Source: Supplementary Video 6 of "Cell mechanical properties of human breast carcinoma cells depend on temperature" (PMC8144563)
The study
The authors use magnetic tweezers to apply force to beads attached to cultured human breast cancer cells (MCF-7 and MDA-MB-231) at set temperatures between 25 and 45 °C, with or without cytoskeletal drugs, and measure the cells' mechanical properties.

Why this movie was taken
It is one of a set comparing cells filmed at the beginning and at the end of a measurement session (up to 40 min) at the lowest and highest temperatures. This one is a representative MCF-7 cell at the beginning of a session at 45 °C; no drug is mentioned. A 4.5 µm superparamagnetic bead coated with fibronectin is bound to the cell. The conical tip of the magnetic tweezer is placed about 20-50 µm from the bead. The protocol is a constant 1 nN force for 2 s, then 2 s without force; the frame interval and the frame at which force starts are not given. Single panel, greyscale, 40-fold magnification, inverted microscope; no fluorescent marker is described. Scale bar 10 µm.

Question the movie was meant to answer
How do the bead and the cell behave during the force protocol at this temperature, and what does the cell look like early in the session?

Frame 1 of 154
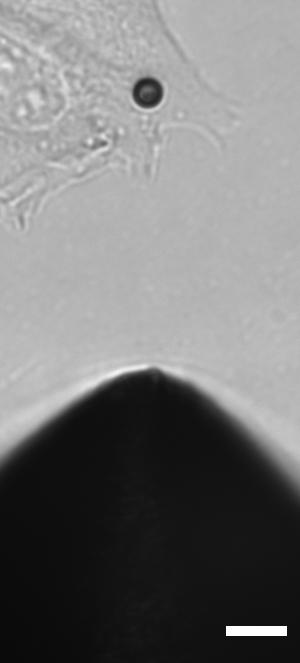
An MCF-7 cell lies spread on its substrate, and a fibronectin-coated bead sits on the thin part of the cell between the nucleus and the free margin. Fibronectin is a ligand for integrins, which in adherent cells connect through talin and vinculin to the actin network, so the bead probably acts as a handle on the cortex and the adhesions that anchor it. When the tip, about 45 µm away, pulls with 1 nN, the cell should stretch elastically and then creep as crosslinks slip and filaments rearrange; how far the bead returns in the following 2 s separates stored from dissipated deformation. Heat could change this response by speeding crosslinker unbinding and myosin activity, or by damaging proteins, since 45 °C is a heat-shock temperature for human cells.

The cell still looks intact early in the session. Its nucleus has a smooth outline with nucleolus-like bodies inside, its cytoplasm is granular, and no blebs or rounding are visible. The margin curves inward between pointed attachments, as expected of a cell under tension, and the thin processes facing the tip could be retraction fibres or small protrusions. One frame cannot show whether force is already on, so this bead position serves only as a provisional reference.

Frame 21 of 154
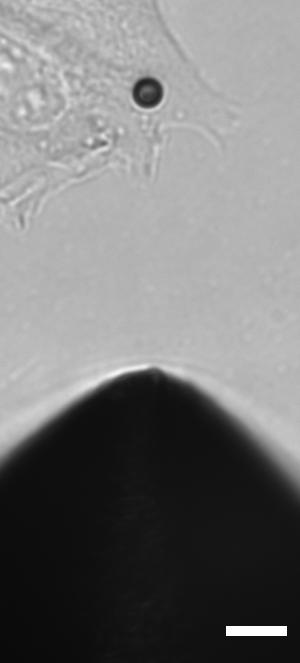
The cell holds the bead still over these 20 frames, so its cortex and adhesions are in mechanical balance around it. The bead stays within about 0.01 µm of its starting position. A 1 nN pull switched on in this interval should have given a quick elastic step followed by creep, and neither is present. A force already on since before the first frame is unlikely, because loaded cells go on creeping; in MCF-7 cells at 37 °C the displacement under 1 nN follows a weak power law (PMC7417586). This is therefore most likely the rest period, and the first bead position can serve as the zero-force reference.

The cell is not wholly at rest. Its edge between the processes facing the tip, and the granules just behind that edge, have shifted about 0.03-0.04 µm toward the cell body, while the opposite concave margin and the nucleus stay within about 0.01 µm along that direction. This is probably slow retraction or retrograde flow of the edge. The bead does not follow it, so it is anchored outside that moving region. No blebbing is visible.

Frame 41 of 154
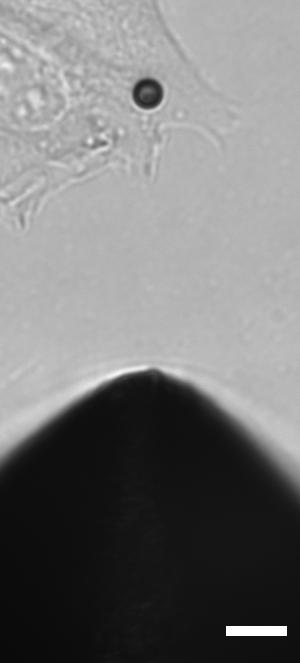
The magnet now pulls, and the cell yields. At frame 38 the bead jumps about 0.08 µm toward the tip within one frame and reaches about 0.16 µm by frame 41, slowing as it goes. Until frame 37 it had not left its resting position by more than about 0.01 µm, and the nucleus and concave margin do not share the jump, so this is a local response of the bead's attachment and not a shift of the field.

A fast first step followed by slower yielding is what a viscoelastic cortex does when force comes on. The step is the nearly elastic stretch of the actin network and its links to the integrins; the slower part probably begins as crosslinks slip and filaments slide or reorient. No label shows these molecules here.

The edge nearest the tip keeps withdrawing slowly toward the cell body, opposite to the pull, as it did before the force. The cell therefore does not give way as a whole. No blebs have appeared.

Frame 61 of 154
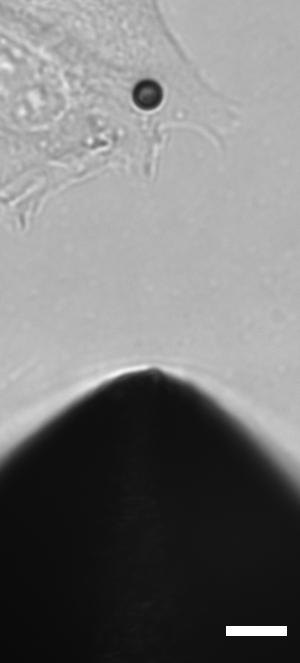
The cell creeps under the pull: the bead goes on moving toward the tip, from about 0.16 µm to about 0.31 µm from its resting place, and moves ever more slowly. The nucleus and concave margin stay within about 0.02 µm, so the strain is in the material around the bead.

Creep that decelerates without stopping is known from MCF-7 cells at 37 °C, where displacement under 1 nN follows a weak power law (PMC7417586). Such a curve implies many bonds with very different lifetimes: the weakest crosslinks and adhesion bonds let go first, and load passes to longer-lived ones. That molecular reading is a guess here.

The bead also slips about 0.04 µm sideways toward the nucleus, perhaps because the attachment is tethered unevenly. The processes and edge facing the tip keep withdrawing slowly at about their earlier pace, so the force on the bead does not visibly hold them back. The cell shows no blebbing or rounding.

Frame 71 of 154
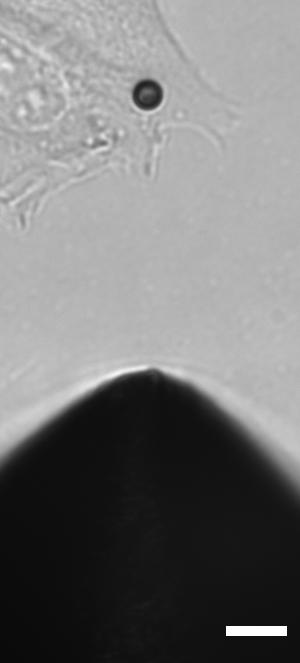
The cell keeps creeping under load: over these ten frames the bead gains about 0.03 µm more, reaching about 0.345 µm from its resting place. It now advances at roughly half its pace of the previous interval, so the attachment resists more the longer it is pulled but has not reached a steady length.

Continued slow yielding suggests that bonds and crosslinks in the network are still letting go and re-forming under load, while the bead stays firmly bound. A purely elastic cortex would have stopped moving by now, and a purely fluid one would have kept a constant speed. The behaviour lies between the two.

The nucleus keeps its outline and the concave margin stays in place. The edge facing the tip continues its slow withdrawal. No blebs or rounding are visible, so there is no gross heat injury at this early stage of the session.

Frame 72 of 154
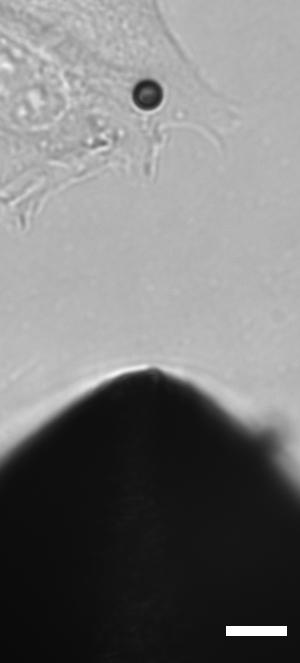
The cell itself shows no new response: the bead stays about 0.345 µm from its resting place, displaced by the pull that began more than 30 frames earlier and is still creeping only slowly. The change is outside the cell, where a blurred dark body, roughly bead-sized, appears on the flank of the tip within one frame.

It is probably an unbound superparamagnetic bead or small cluster captured from above or below the focal plane. In water-like medium, drag is so small that about 1 nN would carry a free 4.5 µm bead tens of micrometres within milliseconds, so a one-frame arrival is plausible. Drifting debris could also explain it.

The arrival does not mark force onset, because the cell-bound bead makes no step here. It contrasts the two situations: a free bead would be swept to the tip, whereas the cell's adhesions and cortex limit the bound one to a fraction of a micrometre.

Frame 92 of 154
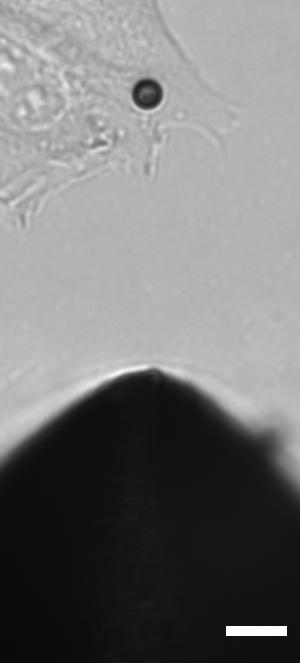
The pull ends and the cell recoils. The bead first creeps on to about 0.40 µm at frames 83-84; then at frame 85 it springs back about 0.09 µm toward the cell body in one frame, and by frame 92 it is about 0.22 µm from its resting place. The first backward step is as large and quick as the step when force came on, which means that the cortex and its links to the bead stored elastic energy throughout the creep.

Force was on from frame 38 to frame 84, or 47 frames. If that is the 2 s pulse, each frame lasts about 43 ms. The creep then fits a power law with a compliance of about 0.31 µm/nN at 1 s and an exponent near 0.36, between an elastic solid (0) and a viscous fluid (1), assuming the nominal 1 nN.

About 45% of the stretch has been recovered by frame 92, and the return is slowing as internal friction resists it. The body on the tip flank stays after release, so it probably sticks to the metal. The cell shows no blebs.

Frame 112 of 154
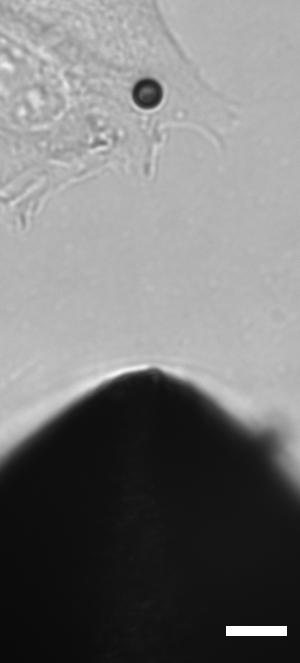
The cell continues to relax without load: the bead drifts back from about 0.22 µm to about 0.15 µm from its resting place, more slowly with every frame. About 62% of the peak stretch has now been recovered.

The fast recoil is over, so this is delayed recovery, in which the stretched network probably pulls the bead home against the friction of the crowded cytoplasm and of crosslinks that must let go and rebind. The bead has not detached, so its bonds to the cell outlasted the pulse. Its sideways offset of about 0.05 µm toward the nucleus does not relax, so that part of the movement was not stored elastically.

Meanwhile the edge facing the tip, with its processes and nearby granules, withdraws another 0.04-0.06 µm toward the cell body, somewhat faster than before. The nucleus and concave margin stay in place, without blebs.

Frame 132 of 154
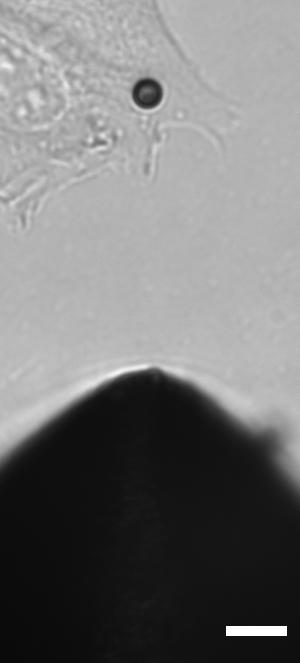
The cell has nearly finished relaxing: the bead moves back only about 0.03 µm more, to about 0.12 µm from its resting place, and the curve is flattening. Roughly 70% of the peak stretch is now recovered.

The remaining offset is dissipated deformation on this timescale. Actin crosslinks or adhesion bonds probably let go during the pull and re-formed in new positions, so the network's rest shape around the bead moved toward the tip. A still slower return cannot be excluded.

The edge facing the tip moves further inward, by about 0.04-0.05 µm in these frames, and the granules behind it travel with it. This withdrawal has continued at rest, under load and after release, so the cell probably drives it, by retraction or actomyosin flow, independently of the bead. The nucleus is intact and no blebs have appeared.

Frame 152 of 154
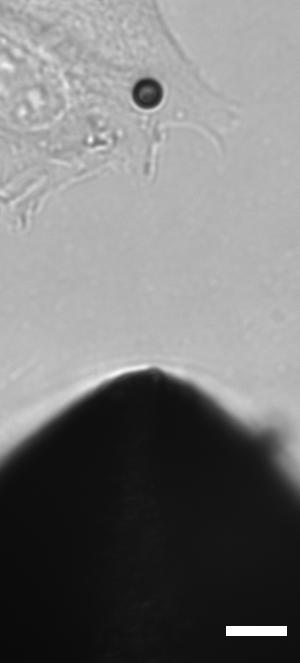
The cell no longer moves the bead: it rests about 0.12 µm closer to the tip than before the pull, changing by less than 0.01 µm over these frames. The recovery has reached a plateau with about 70% of the peak stretch returned and the rest kept as a lasting deformation, at least for the time filmed.

The nearby edge, in contrast, goes on withdrawing. The edge, its processes and the granules behind it have now moved about 0.22-0.27 µm toward the cell body since the start, while the opposite margin has moved only about 0.01 µm along that direction. At about 43 ms per frame this is some 0.04 µm/s, a plausible speed for edge retraction or retrograde flow. Because the bead holds its place while this happens only a few micrometres away, its plateau is not simply the edge dragging it back.

The intact nucleus and the absence of blebs show that gross injury is absent early at 45 °C; slower protein damage could still develop over the session.

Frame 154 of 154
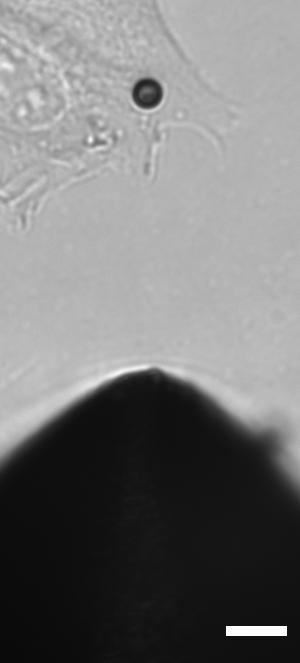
The cell did not visibly change in the last two frames: its integrin-cortex linkage holds the bead at the plateau, about 0.12 µm from its resting place. No second pull begins.

The movie therefore ends with a cell that has gone through one complete cycle early in the session at 45 °C: rest, about 0.40 µm of stretch and creep under force, then recoil and slow recovery of about 70%. This is the behaviour of a viscoelastic solid that also flows a little, as expected of a crosslinked actin cortex whose links turn over. The cell keeps its spread shape and its bead throughout, and its nucleus stays intact, while the edge facing the tip withdraws slightly.

Whether heat stiffens or softens this linkage cannot be judged from one cell at one temperature; it needs many cells at 25 and 45 °C, at the beginning and end of the session.

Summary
The MCF-7 cell holds the fibronectin-coated bead, probably through integrins coupled to actin, and responds to the pull as a viscoelastic material. At frames 1-37 the bead rests within about 0.01 µm. At frame 38 force comes on: the bead jumps about 0.08 µm toward the tip in one frame, then creeps ever more slowly to about 0.40 µm at frames 83-84. At frame 85 force goes off: the bead springs back about 0.09 µm in one frame, relaxes more slowly, and settles about 0.12 µm from its start, so about 70% of the stretch is recovered. The loaded phase lasts 47 frames; if that is the 2 s pulse, each frame is about 43 ms.

A dark body, probably a free bead, reached the tip at frame 72, in the middle of the loaded phase, and stayed after release, so it dates neither onset nor release.

The cell remained spread and bleb-free but was not static: its edge facing the tip, with the processes and granules there, withdrew by about 0.22-0.27 µm, before, during and after the pull.

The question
The movie answers this for one cell. The bead stays bound, steps and creeps under force, then recoils partly. Taking the nominal 1 nN, the compliance is about 0.31 µm/nN at 1 s and 0.40 µm/nN at 2 s, and the creep fits a power law with an exponent near 0.36. A weak power law also describes MCF-7 cells at 37 °C (PMC7417586).

Early in the session the cell is spread and attached, with an intact nucleus and no blebs, so gross heat injury is absent. Slower protein damage cannot be excluded.

The study's other MCF-7 movies show the same step, creep and partial return. The peak is about 0.5 µm at the beginning at 25 °C, with about half kept at the end of that movie, and about 2.0 µm at the end of a session at 45 °C, with about a third kept. The last cell yields about five times more than this one, which would fit softening or weaker anchorage with time in heat. However, each movie shows one cell, and bead placement varies, so these differences cannot be assigned to heat or time.

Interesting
1. The edge facing the tip, its processes and the granules behind it move slowly toward the cell body, at some 0.04 µm/s on the inferred frame time, while the nucleus and opposite margin stay nearly in place. The movement is clear; its cause, retraction or actomyosin-driven flow, is a guess. Actin labelling with and without blebbistatin, at 25 and 45 °C, would test it.

2. The bead sits only a few micrometres from this moving edge yet does not follow it before the pull or on the plateau, so its anchorage seems separate, perhaps a more firmly attached part of the cortex. Cytoplasm about 5-6 µm from the bead moves at most about 0.03 µm with force onset and release, so the deformation is local; that small value is close to the measurement limit. Small beads on the membrane or labelled actin would map the strain.

3. About 0.12 µm of the pull, and a sideways shift of about 0.05 µm toward the nucleus, are not recovered. They probably reflect crosslinks or adhesion bonds that let go under load and re-formed elsewhere, though a slower return is possible. Longer filming and repeated pulses would tell; latrunculin should increase the displacement if actin carries the load.

